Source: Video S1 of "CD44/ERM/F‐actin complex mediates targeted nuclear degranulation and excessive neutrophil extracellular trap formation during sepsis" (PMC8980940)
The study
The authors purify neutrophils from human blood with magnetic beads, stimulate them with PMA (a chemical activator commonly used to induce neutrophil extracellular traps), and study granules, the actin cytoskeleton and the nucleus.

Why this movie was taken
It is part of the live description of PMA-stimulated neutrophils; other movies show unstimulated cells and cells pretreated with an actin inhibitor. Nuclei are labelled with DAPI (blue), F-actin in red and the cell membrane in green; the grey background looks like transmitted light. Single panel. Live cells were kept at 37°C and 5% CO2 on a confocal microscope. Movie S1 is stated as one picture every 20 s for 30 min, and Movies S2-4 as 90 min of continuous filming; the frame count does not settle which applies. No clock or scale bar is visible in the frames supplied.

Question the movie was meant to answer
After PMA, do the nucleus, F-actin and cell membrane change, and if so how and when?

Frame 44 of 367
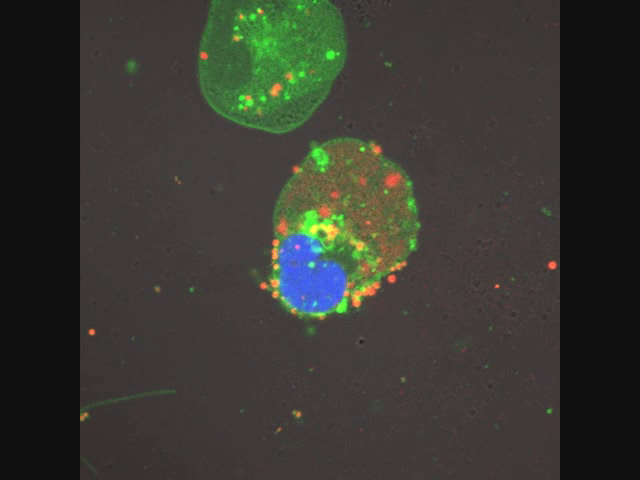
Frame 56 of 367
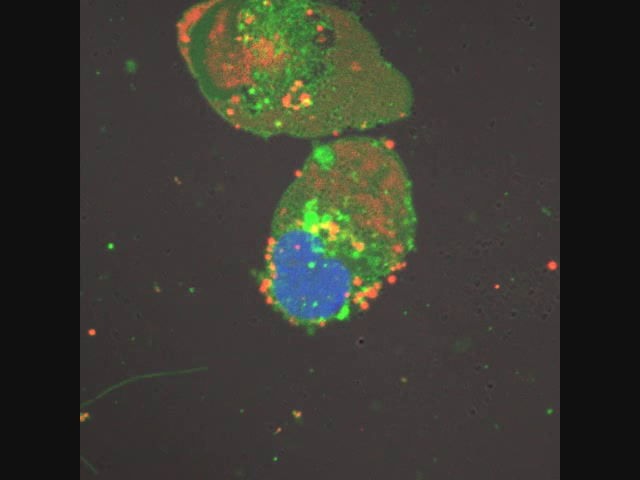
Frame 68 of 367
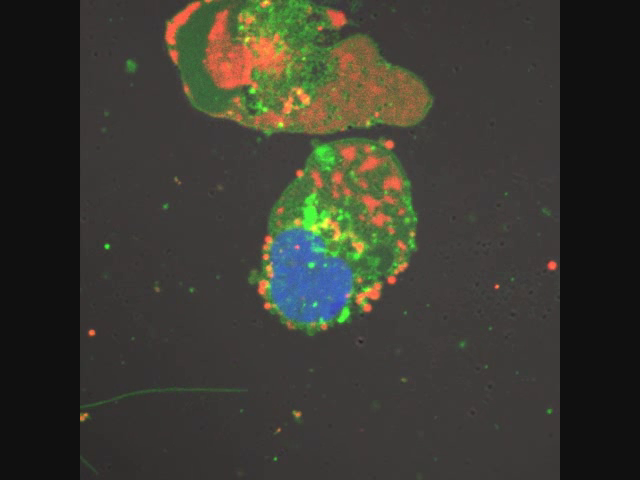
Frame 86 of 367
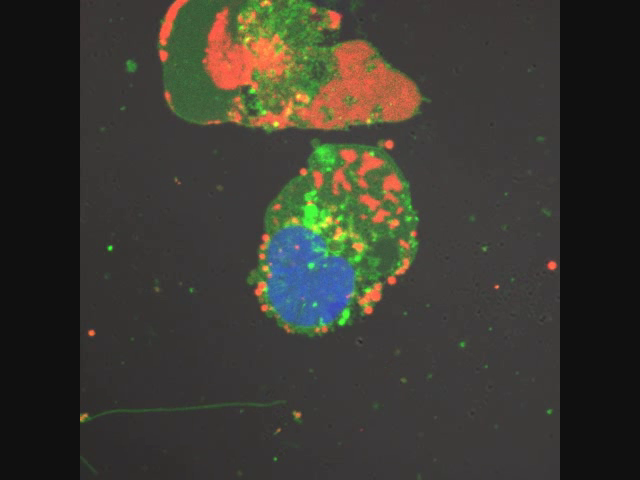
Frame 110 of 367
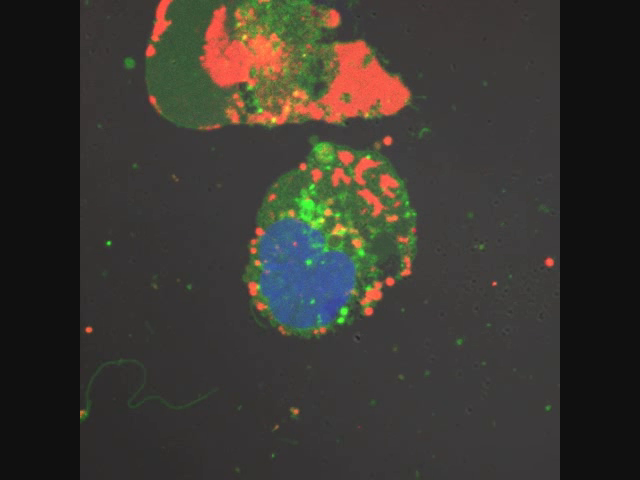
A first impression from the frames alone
F-actin label fills a nucleus-like compartment and stays there when the lobe's label escapes. Seen: the sharply outlined zone has no F-actin label at frame 44, holds it by frame 56, saturates in later pictures, and remains the brightest body through frame 363. The lobe, equally bright before frame 170, loses most of its label after rupture. So the two regions hold the label differently: bound or trapped in the body, largely mobile in the lobe. Inference: actin or cofilin-actin structures in a nucleus, a dense cytoplasmic actin body, or nonspecific probe binding to nuclear material. Filling of a nucleus-like compartment with actin label before cell rupture is not explained by the background.

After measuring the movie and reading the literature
Actin label persists beside a swelling zone
In one dying human neutrophil, red actin label appeared through most of the cell at once and persisted in one dense patch; the patch did not swell as a nucleus would, so it may be packed cytoplasm, but no test here shows which compartment it is.

When a neutrophil makes extracellular traps, its actin skeleton rearranges and breaks down, its chromatin swells, and the cell tears open. The first reader saw actin label fill a nucleus-like zone of a DAPI-negative cell and stay there after a lobe emptied. This is one cell. The tests that would settle it (optical sections, lamin, bleaching recovery, a probe control) are not in the files and could not be run.

The filling is seen. Red excess in the zone rises from 3 (frame 48) to 29, 70 and then 173 (frame 103), and the body shares the earlier zone's right and lower edges. But in the same picture step vesicle centre, lobe, lower cytoplasm and cortex of this cell also gain red, the centre more than the zone, while the main cell hardly changes. Outline and texture jump too. Onset is therefore cell-wide; whether from probe entry, polymerisation or a plane shift is untested.

Retention is seen. At rupture the lobe loses over half its red excess, keeping about 45%, while the body falls only slightly (R 246 to 228) and remains partly clipped. Because both were clipped and the tear was at the lobe, binding and position cannot be separated.

What the body is remains inferred. The red-free crescent beside it dips from 2,271 to 1,447 pixels, then grows to 9,733 while the main DAPI nucleus doubles, and breaks open; the body stays at 2,374-2,775 after frame 55. Missing blue does not exclude a nucleus: in S2-S4 one unstained cell's swelling lobes turn blue only after a field-wide blue jump. Blue in the crescent was not shown before rupture, and the late excess is a few grey levels. I favour packed cytoplasmic actin beside an unstained nucleus (55%). Matching edges and equal green level speak against it.

The nuclear reading survives weakly. In 1 of 3 measured PMA-treated DAPI nuclei (S2), red on the right rises from 74 to 146 while the left stays at 73-86, then falls to 109. The other two, and the unstimulated cell, show no rise; the cytochalasin cell has no usable red.

The paper reports F-actin repolymerisation, and its Fig. 2A shows actin label over nuclei at 30 min, without comment in the passages read. Neubert et al. report remaining F-actin at the cell margin during NETosis. What is left as new is one dense internal patch outlasting rupture, once.

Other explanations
1) One nuclear lobe filled with actin label, the other not: about 20%. For: edge match at frame 48; 1 of 3 measured PMA-treated DAPI nuclei (S2) gains red on its right side, 74 to 146 by frame 168, left 73-86. Against: 2 of 3 show no rise; S2's right side later falls to 109 (frame 324) with coarsening; the body here never swells and is much brighter.
2) Label above or below a nucleus, or plane shift: about 13%. For: jump at frames 48-55; single plane. Against: sharp edges kept for 300 frames.
3) Nonspecific dye binding after dye entry: about 12%. For: cell-wide onset; the live probe is not stated in the passages read, and the phalloidin listed for fixed staining would not normally enter an intact cell (established knowledge). Against: crescent and main DAPI nucleus exclude red; cortex and lamella are labelled.
Retention contrast may be positional: the lobe is where the cell tore.

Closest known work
Nearest opened: PMC6138659 (actin passages; Neubert 2018). After PMA F-actin first becomes prominent, then diminishes, remaining F-actin collects at the cell margin, and chromatin swelling drives rupture. Same: F-actin remnants beside swelling chromatin. Left as new: one dense internal patch that outlasts rupture, in 1 cell.
PMC8980940 (opened; source): repolymerisation after PMA; Fig. 2A overlap of actin label with nuclei.
PMC10418979 (opened, passages): F-actin moves from cortex to granular central clusters; fixed cells, early stage.
PMC4471680 (abstract only): elastase degrades F-actin before entering the nucleus.
PMC8899566 (abstract only): actomyosin in NETosis and nuclear rupture.
PMC12583611 (abstract only): nuclear F-actin after envelope rupture in confined migration; nearest to rival 1, not NETosis.
PMC7502743 (listed only): early actin disassembly.
PMC7132277 (Thiam 2020): could not be opened.

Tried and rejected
Global gain change at frame 50: rejected. DAPI in the body: untestable, red clips and overlaps. DAPI in the crescent before rupture: not shown (B-R -11 at frame 96, -5 at 139, about 0 at 163; background -4 to -2), so nuclear identity rests on shape, swelling and a weak late blue excess. Frame-48 automatic area (6,126 px) merged cell and zone; not used. Cortex region's fall after frame 67 (152 to 5) is the cell edge moving out of a fixed box, not label loss. S1 nuclear red in a check is relative to frame background, so negative values mean only no red excess. S2 mask at frame 348 dropped part of the nucleus; not used. S2's lower cell has red-rich pixels at its nuclear edge from frame 1 (95th percentile 164, falling to 61), so no rise. Thiam 2020 not in the open collection.

